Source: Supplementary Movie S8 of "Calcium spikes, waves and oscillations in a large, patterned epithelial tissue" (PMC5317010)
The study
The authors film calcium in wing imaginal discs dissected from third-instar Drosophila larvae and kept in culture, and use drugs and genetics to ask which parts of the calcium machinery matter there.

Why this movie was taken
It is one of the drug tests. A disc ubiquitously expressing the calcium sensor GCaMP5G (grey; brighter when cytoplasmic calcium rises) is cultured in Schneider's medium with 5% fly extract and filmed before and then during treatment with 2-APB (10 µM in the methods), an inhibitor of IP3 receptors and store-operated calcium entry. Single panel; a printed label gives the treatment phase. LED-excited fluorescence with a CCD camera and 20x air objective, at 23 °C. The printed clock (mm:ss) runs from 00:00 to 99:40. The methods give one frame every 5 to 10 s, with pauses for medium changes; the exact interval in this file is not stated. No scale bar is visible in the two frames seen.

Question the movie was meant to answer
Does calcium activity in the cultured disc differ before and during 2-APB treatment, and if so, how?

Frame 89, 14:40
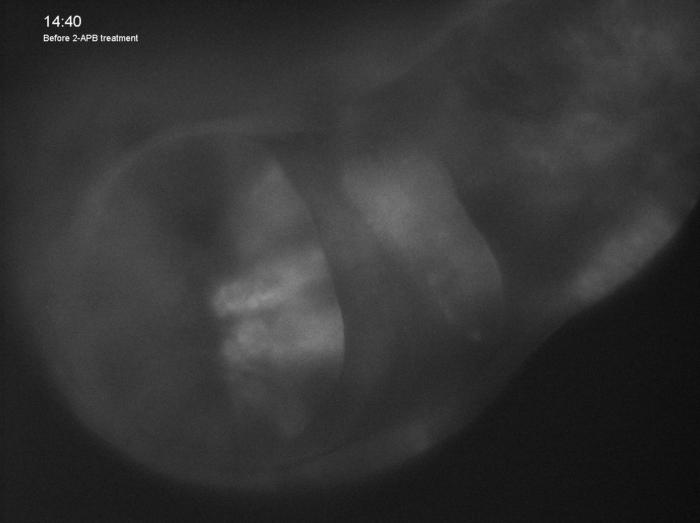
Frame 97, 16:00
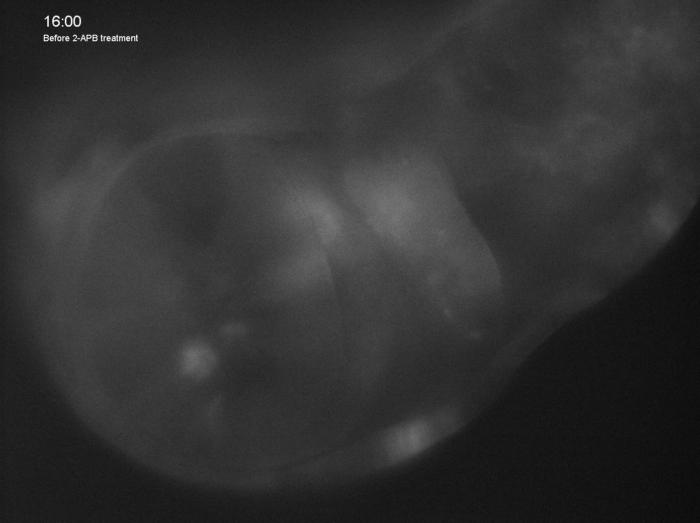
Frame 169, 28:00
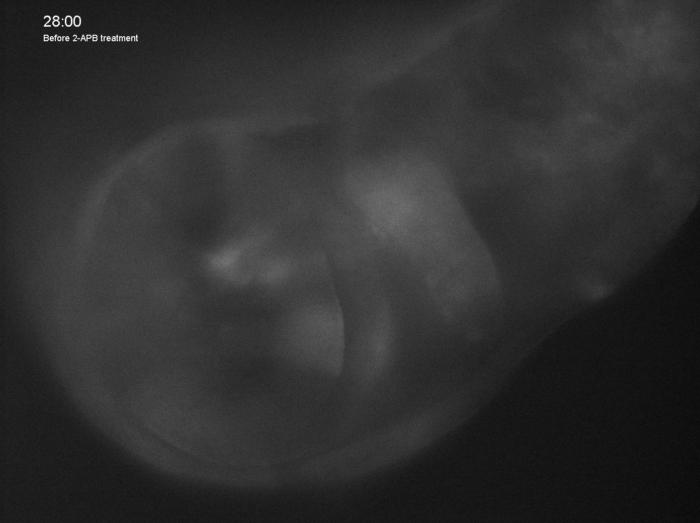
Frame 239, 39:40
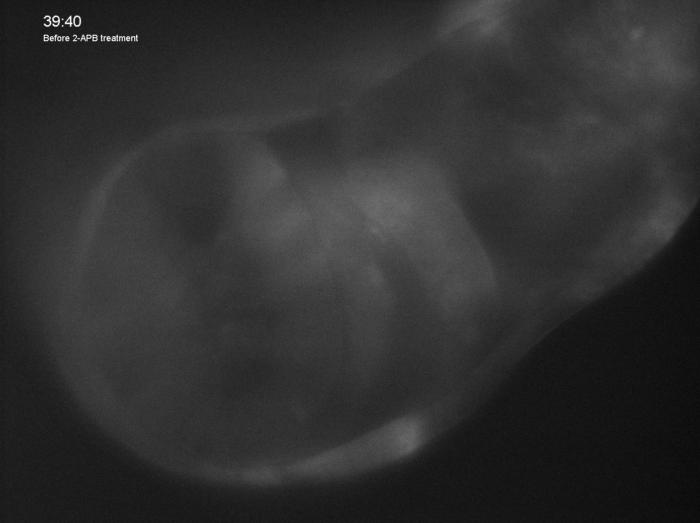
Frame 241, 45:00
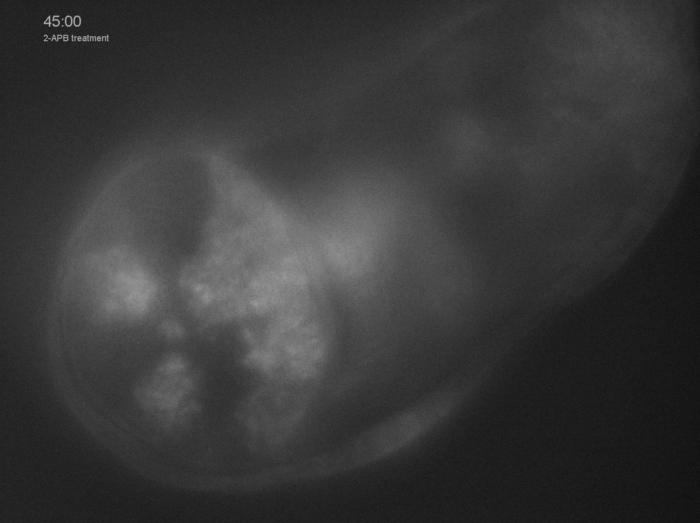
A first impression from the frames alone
Diffuse calcium signal outside the far rim comes shortly before the far-side pouch fires, twice. Seen: a blurred rise outside the far rim at 16:00-16:10 comes before far-side pouch firing at 17:00-18:20. A similar blurred rise at 32:20, when the pouch is almost quiet, comes just before a far-side spot at 32:40 that fills that side by 34:00. Known: this study attributes an out-of-focus wave in another disc to the peripodial layer. Inference: peripodial or rim cells may trigger the columnar epithelium around the disc edge, so some pouch waves that look spontaneous may be imported. Two cases only, and chance overlap is possible.

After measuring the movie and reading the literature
Rim calcium precedes only some pouch waves
In one cultured fly wing disc, calcium waves in the tissue around the pouch came before two of five waves in the neighbouring pouch, and one of those two began inside the pouch and spread outward, so a trigger from outside is possible but not shown.

The layer that glows outside the rim, and whether it triggers the pouch, cannot be tested in this wide-field movie of a ubiquitous sensor. What can be tested is timing, and it is mixed.

The first reader saw a blurred rise outside the far rim twice, each before far-side pouch firing. Both are real, more than twentyfold above frame noise, with no drift or repeated frames to explain them. They are waves moving along the rim for minutes, and their half-rise leads pouch onset by 80 s in both cases.

Over the untreated stretch after frame 55, the adjacent rim was bright before 2 of 5 far-side firings and near baseline before 3 of 5. Counted that way, circular shifts give p of about 0.25. Against my reading, the mean rim level before onset is higher than in shifted traces, p 0.005 to 0.011; but the sector was picked from these two events, and they carry the result. Other stretches of rim were active before one of the three exceptions and weakly before another; for the whole far rim the count is 3 of 5, with that rim active half the time.

Onset order splits the two cases. In the second, the pouch starts at an interior spot and spreads outward, which argues against entry from the edge. In the first, the order in the local sector runs inward, though nearly simultaneous at 10 s sampling.

Other movies also split. S1 shows no stable rim lead, with at least 1 of 4 pouch waves beside a silent rim. In sampled S4 frames, the pouch is active before an edge wave appears. In S9, 4 of 5 rim rises in one sector continue to the pouch, in one disc (seen). So entry from surrounding tissue can be seen in these cultures, but nothing there identifies the peripodial layer.

The source paper already describes separate hinge, pouch and peripodial waves, a dorsal/ventral border that waves do not cross, and coupling with the hinge at fold-free sides. Its figures for this experiment give one pouch trace, and Figs S1, S2 and S4 add no rim timing. Two further wing-disc papers, opened by passages, gave no peripodial trigger.

I favour neighbouring domains on largely separate schedules, about 50%, with in-plane entry next at 25% and a peripodial trigger at 10%. What remains new is small: a lead in 2 of 5 firings in one disc, and inward fronts in S9.

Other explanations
1. A wave in the rim or hinge enters the pouch in the plane of the epithelium, in at least one case: about 25%. For: case 1 order; 4 of 5 rim rises in one sector of S9 continue inward (seen in 18, 21). Against: outward spread in case 2; 3 of 5 firings without adjacent rim signal. Fronts in case 1 are near-simultaneous across the pouch edge at 10 s sampling, so direction is weak.

2. Peripodial cells trigger the columnar pouch (the reader's idea): about 10%. For: blurred signal; the mean-level association; layers are continuous at the disc edge (established anatomy). Against: no blurred sheet was seen crossing the pouch; the paper's peripodial waves start near the notum junction and sweep across the disc, about twice as fast as pouch waves, whereas these follow the rim. Absolute speed cannot be compared, with no scale bar and no usable pouch front speed. In sampled S4 frames the pouch is active well before the edge wave.

3. A shared slow drive excites both tissues: about 14%. It would explain the mean-level association; not separable with two events.

4. Scattered light from active pouch cells: about 1%. In case 2 the adjacent far pouch stayed quiet while the rim rose. Scatter may contribute at frames 33-50 when rim and pouch rise together.

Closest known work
PMC5317010 (opened; source paper, nearest). Same: separate hinge, pouch and peripodial waves, and coupling of pouch with anterior/posterior hinge. Differs: coupling is described from pouch to hinge; no timing of rim against pouch. Left as new: only the measured lead in 2 of 5 firings of one disc, and the inward direction in one sector of S9 (4 of 5 rim rises).

PMC4980486 (opened, passages only). Same: slow InsP3R- and gap-junction-dependent waves in wing disc explants, about 0.4 um/s. Differs: sensor under a pouch driver (nubbin); no peripodial trigger in the passages found.

PMC8601605 (opened, passages only). Same: initiator cells start waves in gap-junction-coupled neighbours. Differs: pouch only; peripodium appears only in the anatomy figure in the passages found.

Six searches gave no paper on peripodial calcium triggering the columnar layer.

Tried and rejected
Scatter from the pouch as the source of the lead: rejected for case 2. Drift and repeated frames: not the cause. Pouch front speed from the 90th percentile of active pixels: unreadable because of several foci, so no rim/pouch speed ratio is claimed. Hand-listed onsets (mean test p about 0.03) were replaced by rule-based ones; this made the mean test stronger (p 0.005-0.011), against my reading, and left the hit count unchanged. My first draft called the rim quiet before three firings: narrowed to the adjacent sector. S3, S4 and S10 were only sampled.

